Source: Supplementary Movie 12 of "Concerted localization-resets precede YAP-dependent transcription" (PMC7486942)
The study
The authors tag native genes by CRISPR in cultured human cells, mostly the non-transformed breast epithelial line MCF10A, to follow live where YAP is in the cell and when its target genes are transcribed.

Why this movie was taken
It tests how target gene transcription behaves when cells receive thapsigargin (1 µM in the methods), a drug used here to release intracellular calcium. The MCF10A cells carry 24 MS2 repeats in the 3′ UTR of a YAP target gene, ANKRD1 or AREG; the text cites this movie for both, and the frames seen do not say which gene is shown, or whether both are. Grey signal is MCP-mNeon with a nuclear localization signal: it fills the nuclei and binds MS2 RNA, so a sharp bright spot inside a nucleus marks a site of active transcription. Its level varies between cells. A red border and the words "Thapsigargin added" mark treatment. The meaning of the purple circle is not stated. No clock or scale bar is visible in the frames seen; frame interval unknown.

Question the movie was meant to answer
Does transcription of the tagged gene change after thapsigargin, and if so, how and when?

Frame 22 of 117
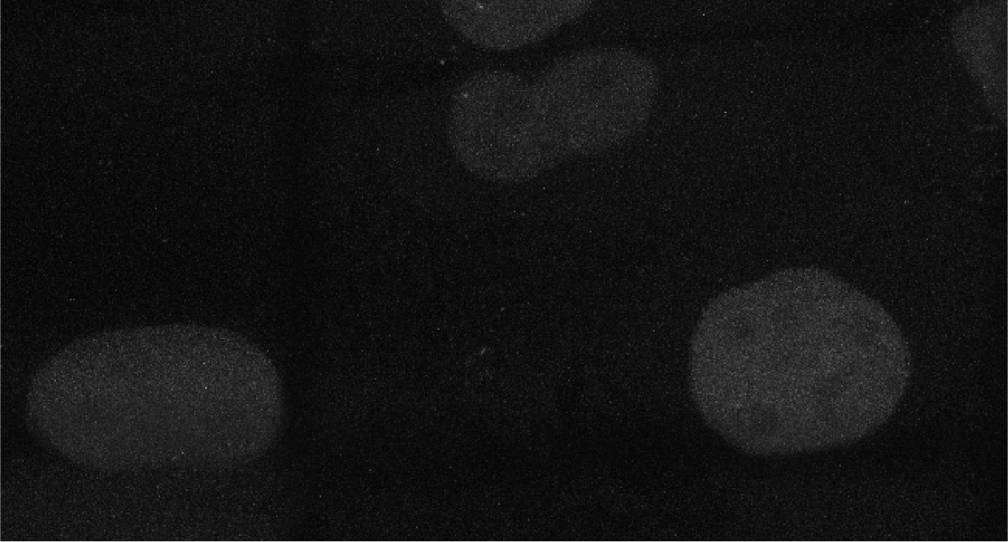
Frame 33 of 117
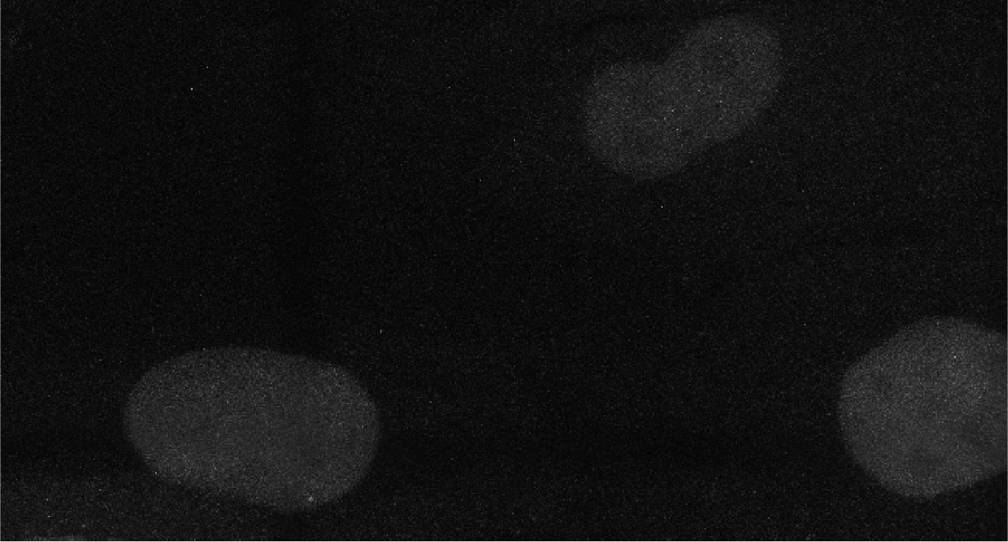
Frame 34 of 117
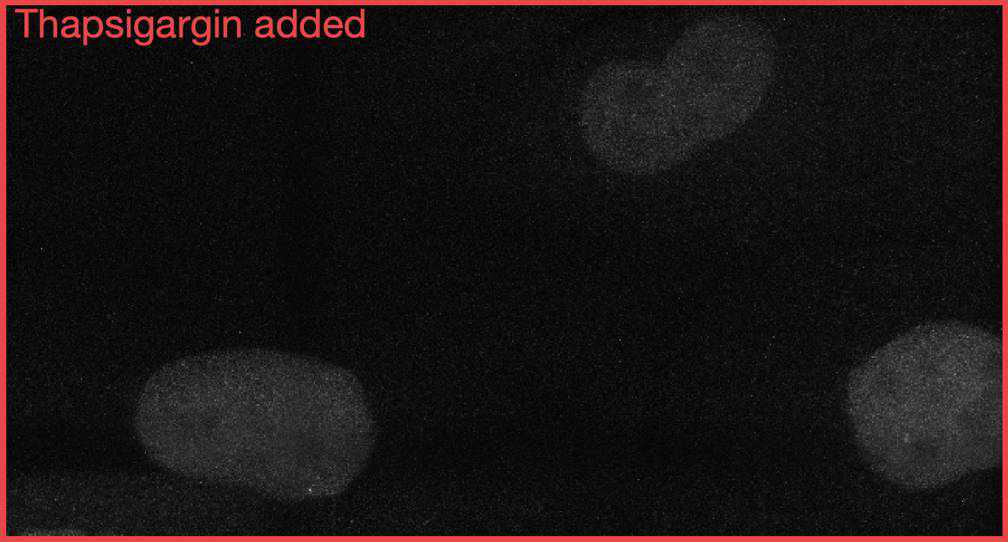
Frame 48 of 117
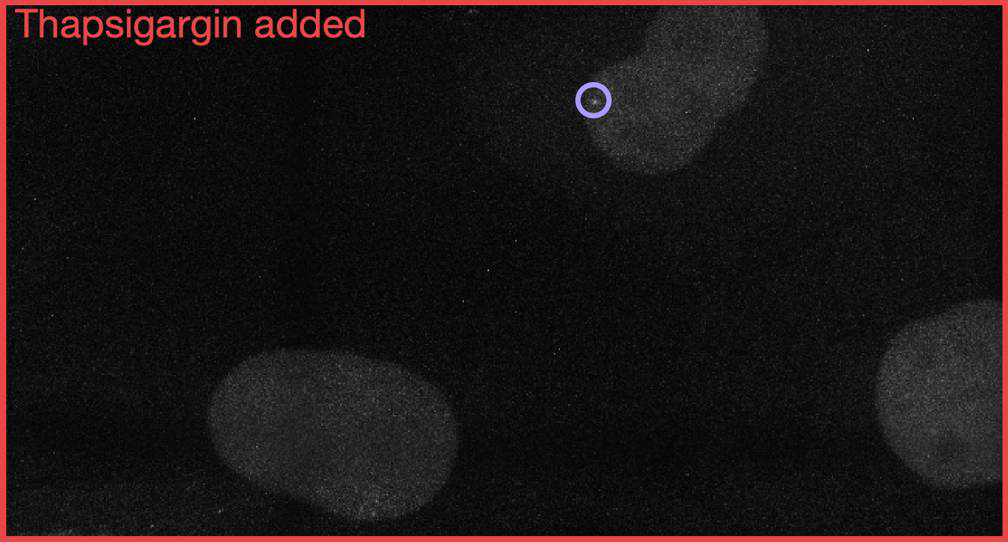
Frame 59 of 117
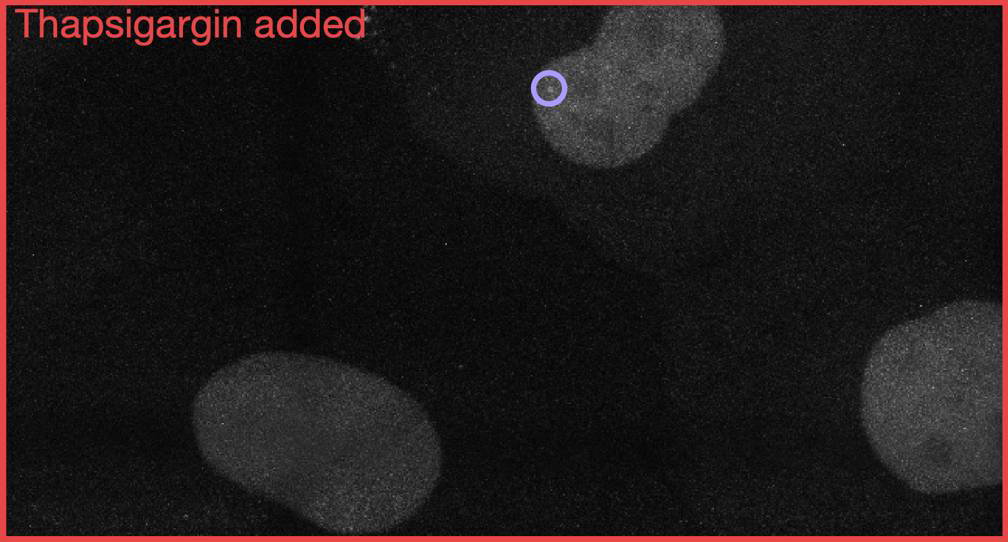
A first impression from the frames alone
Shared travel of the cells slows after thapsigargin, then reverses, and two cells that were separating begin to approach. Before the drug all three nuclei move steadily toward the right side. After the mark they slow, stop around frames 42-48 and drift back. Stage drift could cause the shared part, but relative positions change as well. By eye, the horizontal distance between the two-lobed and elongated nuclei grows over frames 22-32, then shrinks after frame 34 by somewhat under half the length of the elongated nucleus. Calcium is known to control actomyosin, adhesion turnover and polarity, so store release may have disturbed migration or pulled neighbours together. That would also change cell tension, an established input to YAP, giving a mechanical route to ANKRD1 besides direct calcium signalling. Calcium and YAP are not visible, so the mechanism is inference.

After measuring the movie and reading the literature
Nuclei slow after thapsigargin; cause not shown
After a calcium-releasing drug, three breast-cell nuclei in one field slowed and two of their three pairs stopped separating and came closer, but the dish has no fixed mark, there is no untreated twin, and nuclei in another field slow and reverse before the drug too.

What is missing decides this case: Movie 12 has no vehicle field, no fixed mark on the dish and no view of actin, calcium or YAP. Cause and mechanism are untested.

What is seen. In the ANKRD1 field, 3 of 3 nuclei slow after the label, from 11.7, 6.5 and 12.9 px/frame to 4.2, 2.0 and 1.7 in the last window. They stop at different times, about frames 37, 45 and 47-48, and only the two-lobed nucleus travels far back, about 70 px. The horizontal gap between two-lobed and elongated nuclei rises from 392 to 438 px and then falls to 308, half a nuclear length, while true distance falls 11%. Across the drug 2 of 3 pairs turn from separating to approaching; two-lobed/round keeps separating. At first the approach comes from the elongated nucleus travelling on after the others slow, so staggered stopping explains it without any pull between neighbours.

Is it the drug? For it: the timing; 0 of 3 pairs reversing in ANKRD1 control windows before or after; 6 of 7 nuclei over both fields slower at the end than just before treatment; nuclear displacement falling under the drug in Movie 9; no slowing when serum medium was added in Movie 10. Against it: in the AREG field pairs reverse equally often before, across and after the drug, 2 of 6 each time, 3 of 4 nuclei were already slowing before it, one speeds up at first and one ends unchanged. Pairs in Movie 10, without thapsigargin, also reverse, 3 of 16 to 6 of 11 by window. Two fields cannot settle this.

Is it drift? Much of the ANKRD1 change is common to all nuclei, mean x velocity +9.9 to -2.2 px/frame, and could include the stage. Residual motion still falls from 3.4 to 1.4, so drift is not everything. All nuclei also jump and brighten at 32 to 33, before the label, and the elongated nucleus briefly shrinks, fitting handling plus the published nuclear compression.

Contraction of neighbours is disfavoured: 33 Movie 9 pairs show no net approach. A tension route to ANKRD1 has no support; spots are circled at 35-36, before two of three nuclei stop.

The source figures and supplements showing this experiment plot transcription, YAP, calcium and nuclear area, not motion. Nearest is PMC8745645, where excess store-operated entry impedes osteosarcoma migration. A real effect here would be another case of that.

Verdict: slowing and relative change confirmed in one field, synchrony not; ordinary migration and handling about 50%, drug slowing about 40%. Low interest.

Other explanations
1. Thapsigargin slows migration (about 40%). For: the four points listed against the best explanation; slowing survives removal of common motion in ANKRD1 (3.4 to 1.4). Against: AREG topmid ends unchanged (4.2 to 4.3), AREG bottom first speeds up (5.2 to 5.8), right is flat at first (5.6 to 5.7); AREG residual motion was already falling (5.8, 4.1, then 3.1, 2.8). Pairs and nuclei within a field are not independent; effectively two fields.
2. Frame drift (contributor 35%, overlapping with the others; sole cause under 10%). For: most of the ANKRD1 change is in the common component (+9.9 to -2.2) and frames jump at 32 to 33 and, for two AREG nuclei, at 91 to 92 (-34 and -55 px; right -3). Against: residual motion and pair distances change too, which rigid drift cannot do. The dark vertical band belongs to the imaging field and puncta were too transient to use as marks.
3. Contraction pulling neighbours together (about 7%). For: 2 of 3 ANKRD1 pairs approach. Against: the third separates; the approach is explained by staggered stopping; 33 Movie 9 pairs stay at distance ratio 1.00-1.015 over 29 min.
4. Changed motion drives ANKRD1 through tension (under 3%). No test possible. Circled spots at 35-36 precede the stops of round (45) and elongated (47-48); spots also occur before the drug.

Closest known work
Nearest opened: PMC8745645 (passages): excess STIM1-mediated calcium influx impedes migration in osteosarcoma cells. Same: store-operated entry can restrain migration. Differs: chronic STIM1 mutants, cancer line; thapsigargin appears in the passages read only for measuring calcium. Left as new: only the possible acute arrest in MCF10A, unproven here.
PMC9913253 (opened, passages): thapsigargin or ionomycin linked to cortical actin rearrangement in suspended breast cancer cells. Differs: detached cells, no migration measured; some contraction markers did not reach significance.
PMC8158756 (opened, passages): review of store-operated entry in migration; general principle only.
PMC7033940 (abstract opening in search only): store-operated entry and focal adhesion turnover increase migration in ovarian cancer; opposite sign.
PMC7486942 (source, opened): nuclear compression after thapsigargin, no migration data found.

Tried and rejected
Drift as sole cause: rejected (residual motion and distances change). Fixed marks: none usable, so true ground speed is unknown. General contraction: not seen in Movie 9. My draft claim that one cell changing heading explains the pair changes: withdrawn, because elongated/round also approaches. My draft claim that reversal carries almost no information about the drug: narrowed, since ANKRD1 has 0 of 3 in its control windows. Movie 9 +LamΔ50 (5 nuclei, 1 pair) too poor to use. Movie 10 step 12 to 13 is probably a gap with some mislinks. AREG topmid outline jumps at frame 92 (area 12,000 to 17,000), so its positions across the drug, including its one reversal there, are less safe. Frame interval is not stated; about 5 min is inferred from Fig. 6 axes. Movie 4 has 15-min frames and scene changes.

